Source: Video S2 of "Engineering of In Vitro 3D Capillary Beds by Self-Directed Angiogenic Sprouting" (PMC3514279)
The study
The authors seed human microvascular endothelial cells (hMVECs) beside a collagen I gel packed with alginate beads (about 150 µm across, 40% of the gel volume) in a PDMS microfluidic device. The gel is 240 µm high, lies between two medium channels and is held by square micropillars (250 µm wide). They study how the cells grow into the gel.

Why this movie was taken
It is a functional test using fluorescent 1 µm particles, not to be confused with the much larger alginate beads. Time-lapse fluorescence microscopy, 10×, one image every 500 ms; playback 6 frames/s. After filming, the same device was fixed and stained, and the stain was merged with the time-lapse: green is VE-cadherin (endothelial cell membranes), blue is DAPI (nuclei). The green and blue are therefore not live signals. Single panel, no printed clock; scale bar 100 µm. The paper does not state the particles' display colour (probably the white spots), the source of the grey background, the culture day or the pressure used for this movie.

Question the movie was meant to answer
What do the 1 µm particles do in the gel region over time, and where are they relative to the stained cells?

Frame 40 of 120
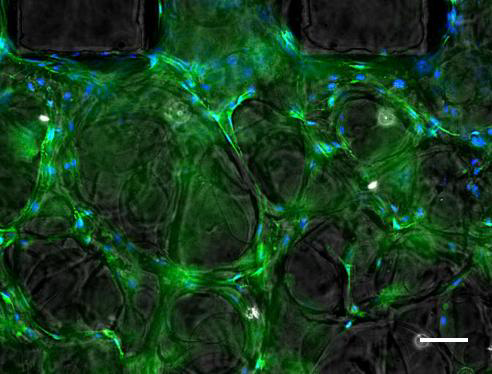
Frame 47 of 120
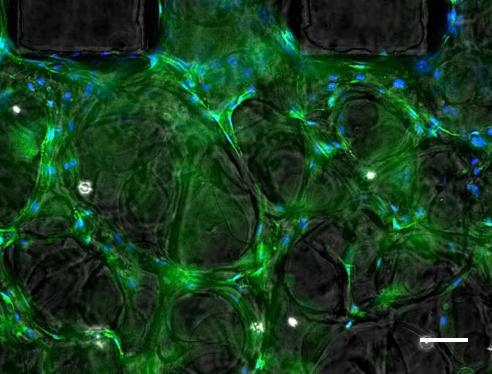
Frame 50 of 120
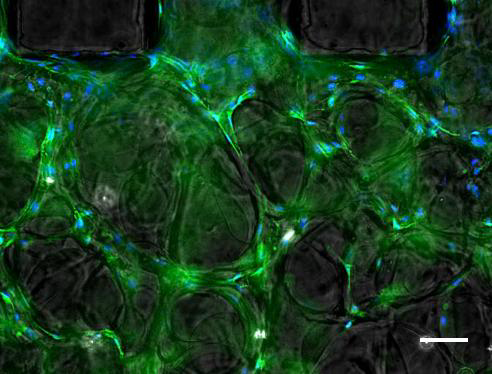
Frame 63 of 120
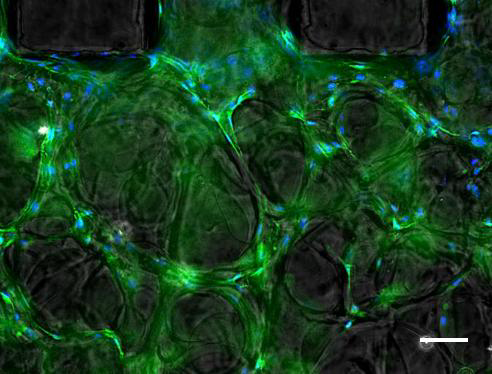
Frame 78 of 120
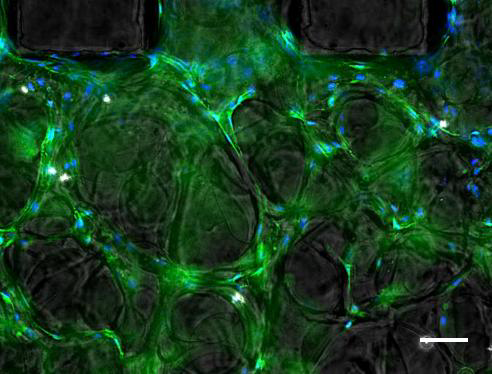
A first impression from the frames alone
Slow clusters already in a branch may divert later arrivals. Seen: the first four left-inlet clusters take the stained strand. The fifth, and the newcomer first visible at frame 75, both turn away along the large bead group's upper margin. Both diversions happen while the third and fourth clusters are slow and close together in the strand (frames 72-82). Established: droplets or cells in branching channels add resistance to the branch they occupy and can redirect followers. Inference: particle load may be changing the flow split, so the network would be traffic-dependent and not simply a fixed set of paths. Only two diversions, and entry position could explain them.

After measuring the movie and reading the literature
Entry position, not traffic, likely sorts the particles
In a lab-grown capillary bed, 2 of 6 bright particle spots turned away from a vessel that already held slow spots, but those 2 had entered nearest one side of the inlet, so their starting position can explain the turn without any traffic effect.

Load and entry position cannot be separated at the left inlet: no high entry is seen with the strand empty, and no low entry with two clusters inside. Cause is therefore inferred.

What is seen: of six left-inlet arrivals, four take the VE-cadherin-rich strand and two, P5 and P6, turn away along the large bead group. P3 and P4 are in the strand at both turns. The reader's order was slightly wrong, since P5 appears at frame 66, before P4 at frame 68.

The traffic reading is not supported. The two diverters are the uppermost two of six at entry: at 12 pixels from the edge they lie at y 56 and 76, the others at 92-104. The smallest gap is only about 19 µm across the inlet, and p is 1/15. P5 was on its upper track before P4 appeared. Two of two arrivals that met one cluster in the strand still entered it. P4 came in no slower than P1 had with the strand empty.

A second junction, upper right, gave an added test. Five of five countable tracks sort by entry position, three left and two right (p=1/10). In three of them both exits were empty, and particles still went both ways. Load is not needed there.

Several measurements go against my reading. P1 and P6 overlap slightly in offset near the junction, 26 against 24 µm. P5 slowed to about 6 pixels per frame in the inlet with P3 and P4 nearby. Tracks 19 and 20 entered the second junction at the same place, yet separated further on. Apparent spot size also differs between the groups, so depth or size may be the sorting property. Spots are near saturation, so single beads and aggregates cannot be told apart; a held 10 µm aggregate could add 10-20% resistance under assumed dimensions, a 1 µm bead about 1%.

I put sorting at entry at 80% and load feedback at 8%. This covers six tracks at one junction and five at another, in one movie; the other two movies contain no flowing particles.

The source paper reports perfusion and preference for larger vessels, but no single routes in the passages read or in any figure, all now viewed. Fig 3d seems to show this same field at Day 7, without particles. Streamline following is established for red cells (PMC6941945), and load-driven alternation for neutrophils in tight channels (PMC7220926). Little is left as new. A decisive test would deliver particles along both inlet sides with the strand empty and loaded.

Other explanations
Occupancy feedback (strand load shifts the flow split); about 8%. FOR: 2 of 2 diversions occur with two clusters inside; P5 slows in the inlet; at the second junction track 7 goes right while spots lie in the left region, and track 19 leaves the path of track 20 ahead of it. A held 10 µm aggregate in an assumed 50 µm lumen 100-200 µm long would add about 11-21% resistance (point-force estimate). AGAINST: a 1 µm bead adds about 0.8-1.6%; P5's track was separate before P4 appeared; P2 and P4 entered with one cluster inside; track 19 still took the left exit with 20 in it; P3 was moving again when P6 turned.
Change of flow over time, global or local; about 6%. Right-hand transit (y 200 to 345) is 5.75-7.2 frames for 7 tracks, f11-f117, no trend. A local change at the left inlet was not tested.
Sorting by particle or aggregate size; about 3%. Apparent size differs but is near-saturated and mixed with focus.
Direct contact or close interaction; about 2%. The nearest strand spot is about 45 px (94 µm) or more away at the turns.
Tracking or display artefact; about 1%. All consecutive frames differ; turns are visible by eye.

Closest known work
Nearest: PMC6941945 (opened, passages). Red cells in a 176-microchannel network; cells near a wall or in a skewed profile follow streamlines into the nearer branch, and upstream history matters. Same: upstream lateral position biases the branch. Differs: confined deformable cells in regular channels. Left as new here: only that a few particles in a self-assembled bed appear to behave this way, which is expected.
PMC7220926 (opened, passages): consecutive neutrophils take alternate branches because the first raises resistance and alters the chemoattractant gradient. Same: a follower avoids an occupied branch. Differs: actively migrating cells obstructing channels of about 5 µm; weaker in larger branches, and 2 µm beads in 10×5 µm channels moved independently of the neutrophils.
PMC5114676 (opened, one passage): two competing rules, higher-flow branch against streamline following.
PMC11480766 (not opened; abstract): red-cell lingering at a bifurcation.

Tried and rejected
One cluster as sufficient cause: rejected in 2 of 2 cases, P2 and P4. General inlet slowing under load: absent for P4, but P5 did slow. Global flow change: no trend in 7 transits. Duplicate frames: none. Early upper-margin spot (f1-45) as proof that the route is used with an empty strand: kept only as weak support, because it had passed the junction before f1 and lay higher; the detector found one lower-strand spot over f1-36, at f5. Later left-inlet arrivals as further tests: none found at f84-120. Depth from spot size and halo: halo is low for all six, so no clear depth difference, but size is near-saturated. Track 27 is not counted at the second junction because its exit is not reached by f120; tracks 0, 1, 6, 8 are not counted because their entry was not tracked. Automatic linking swapped at overlapping rings, so left tracks were rebuilt from detections; P6 was read from the detection list.

